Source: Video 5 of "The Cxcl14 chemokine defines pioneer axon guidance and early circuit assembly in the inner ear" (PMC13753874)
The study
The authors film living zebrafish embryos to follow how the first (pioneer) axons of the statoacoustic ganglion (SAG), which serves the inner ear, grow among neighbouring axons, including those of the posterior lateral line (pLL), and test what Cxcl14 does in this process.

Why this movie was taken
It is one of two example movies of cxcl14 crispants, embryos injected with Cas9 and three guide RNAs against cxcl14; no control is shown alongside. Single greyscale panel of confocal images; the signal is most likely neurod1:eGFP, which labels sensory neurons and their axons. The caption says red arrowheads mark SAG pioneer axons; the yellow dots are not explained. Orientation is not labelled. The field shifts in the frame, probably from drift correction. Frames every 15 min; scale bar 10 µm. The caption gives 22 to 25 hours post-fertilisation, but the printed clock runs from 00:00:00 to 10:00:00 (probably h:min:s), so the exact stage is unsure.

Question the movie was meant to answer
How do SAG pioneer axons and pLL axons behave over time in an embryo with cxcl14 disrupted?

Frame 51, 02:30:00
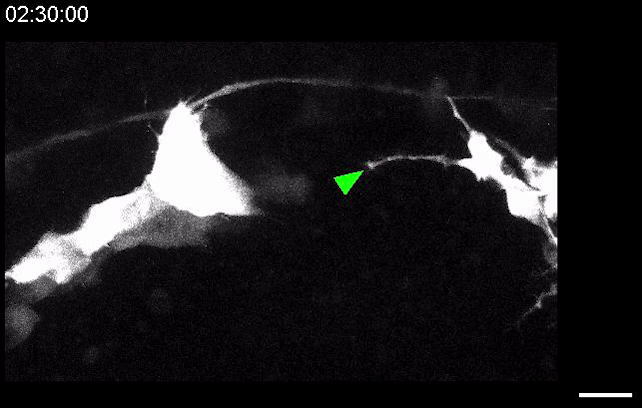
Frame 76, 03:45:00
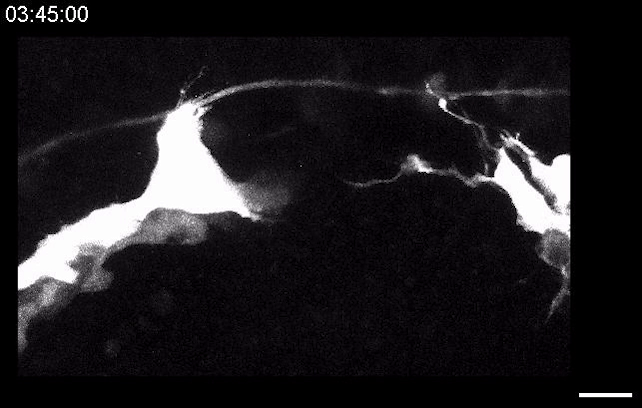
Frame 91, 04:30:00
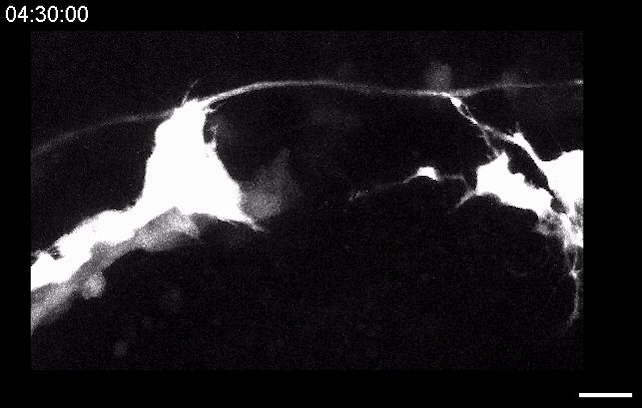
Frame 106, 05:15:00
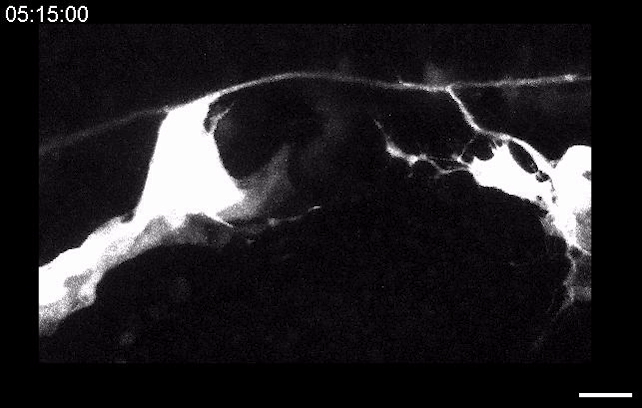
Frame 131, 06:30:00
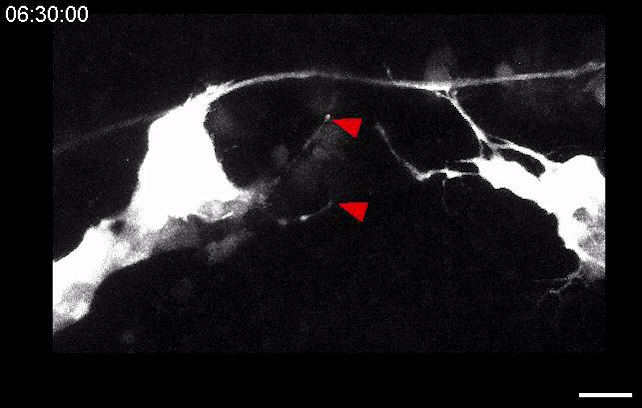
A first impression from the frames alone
PLL neurons end with a second apparent connection to the tract, built by a wandering process. The frames show one pLL link on the tract from about 00:45-01:00. A second process wanders for hours, then apparently merges with the tract at about 08:45, curving toward the SAG, and stays joined to 10:00. By then the main link has also unzipped into two strands. The ganglion therefore ends with two separated apparent entry points. pLL central axons usually enter the hindbrain as a compact root, so this could be an ectopic or split root and not only a misrouted axon that recovered. Whether it relates to Cxcl14 loss is unknown. Overlap in depth could mimic the join.

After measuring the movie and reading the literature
Stray lateral line process apparently rejoins the tract
In one of two filmed zebrafish embryos with the guidance signal Cxcl14 disrupted, a stray process from the lateral line ganglion wanders for about six hours and then appears to join the nerve tract at a second point, but a closer, short-lived side strand also occurs in an apparently normal embryo.

What cannot be tested comes first: depth, hindbrain entry, cell identity, later stages and matched controls. The claim kept is narrow: in 1 of 2 filmed cxcl14 crispants, a process from the lateral line ganglion appears in projection to reach the central tract at a second place.

What is seen. The ganglion first links to the tract at about 00:45-01:00. A second process enters ear territory at about 01:30, extends and pulls back for hours, and by 06:15-06:45 turns up toward the tract. Its tip is just below the tract at 07:45 and forked at 08:00-08:15; one arm then merges obliquely with the tract, toward the SAG. A path test finds a better-than-null route to the tract in 10 of 10 images from 07:45, with an unbroken ridge in 8 of 9 from 08:00; before the approach only 1 of 5 images passes, barely. Two simpler tests were weaker: a column tracker succeeded in 6 of 10 images, and a ridge score 10 px below the tract fell within its null range at three frames. The last few pixels are faint.

The feet are 74-89 px apart at the end: 14-17 um by the captioned bar, perhaps twice that, as the bar looks inconsistent with Video 4 and Fig. 4. The main link is two-stranded at the end, but it had split before.

Is it unusual? A wide second foot appears in 0 of 4 informative other movies. A closer second strand or split link appears in 2 of 4. In crispant Video 4 the strands zip into one root. In Video 2, apparently normal (inferred from Fig. 2), a second strand on the same side is separate for about 1.5 h and then merges. The join in Video 5 is watched for about 2 h, so duration does not set it apart; spacing and detour do, in one embryo.

Explanation, inferred: a defasciculated process that reaches the tract late, a wider version of the normal search phase. The paper reports early defasciculation in normal embryos and, in crispants, defasciculation, otic invasion and only 9% correct entry. Late SAG pioneers may contribute, since a pLL branch entered the ear after their ablation.

Verdict. The projected event holds; a lasting ectopic root is possible but untested. No figure image could be opened. Counting separated feet after 36 hpf in controls and crispants, with z-stacks, would decide.

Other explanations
1. Lasting ectopic or split hindbrain root. For: separate foot with an unbroken ridge in 8 of 9 images. Against: only about 2 h seen; entry not visible; strands zip up in 2 of 4 other movies. About 0.12.

2. Overlap in depth with no contact. For: appears to be a projection; last pixels faint. Against: the tip turns, forks and stays with the tract for nine successive images. About 0.15; would undercut either reading.

3. Secondary to late SAG pioneers. For: the process enters at 01:30, SAG pioneers are marked only from 06:30; a long pLL branch entered the otic domain in some embryos after SAG pioneer ablation. Against: cxcl14 is also expressed at the entry points. A contributing cause compatible with the best explanation, about 0.3.

4. A SAG contact pulls the strand off the root. A SAG neurite reaches the process at about frames 196-202, after the join. About 0.03.

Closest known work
PMC13753874 (source; opened): nearest. Same defasciculation, otic invasion and faulty hindbrain entry of pLL axons in crispants. Left as new: only the late apparent second attachment and its spacing, in 1 embryo.

PMC6415755 (opened in passages): adam19b guides epibranchial sensory axons in the hindbrain; lateral line projections unaffected (0/41); a different system.

PMC10651105 (opened in passages): SAG pioneers guide neuroblasts; the passages read concern the anterior lateral line, not pLL roots.

PMC12848573 (abstract only): peripheral pLL nerve defasciculation in regeneration, not the central root.

PMC6362287 (abstract only): DRG pioneer axons entering the zebrafish spinal cord; a different nerve.

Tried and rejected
Repeated frames as the source of the join: 41 distinct images progress smoothly. Drift: measured relative to the tract in each image. Drawn arrowheads: masked in checks, not in a check. Persistence as a crispant trait: rejected, Video 2 has a strand of comparable duration. Main-link unzipping as a terminal event: rejected. The column tracker of a check gave a mixed answer (6 of 10); the path test of a check, which follows oblique fibres, was then run and agreed with the eye. It was chosen after seeing a check, so it is not independent of that result.

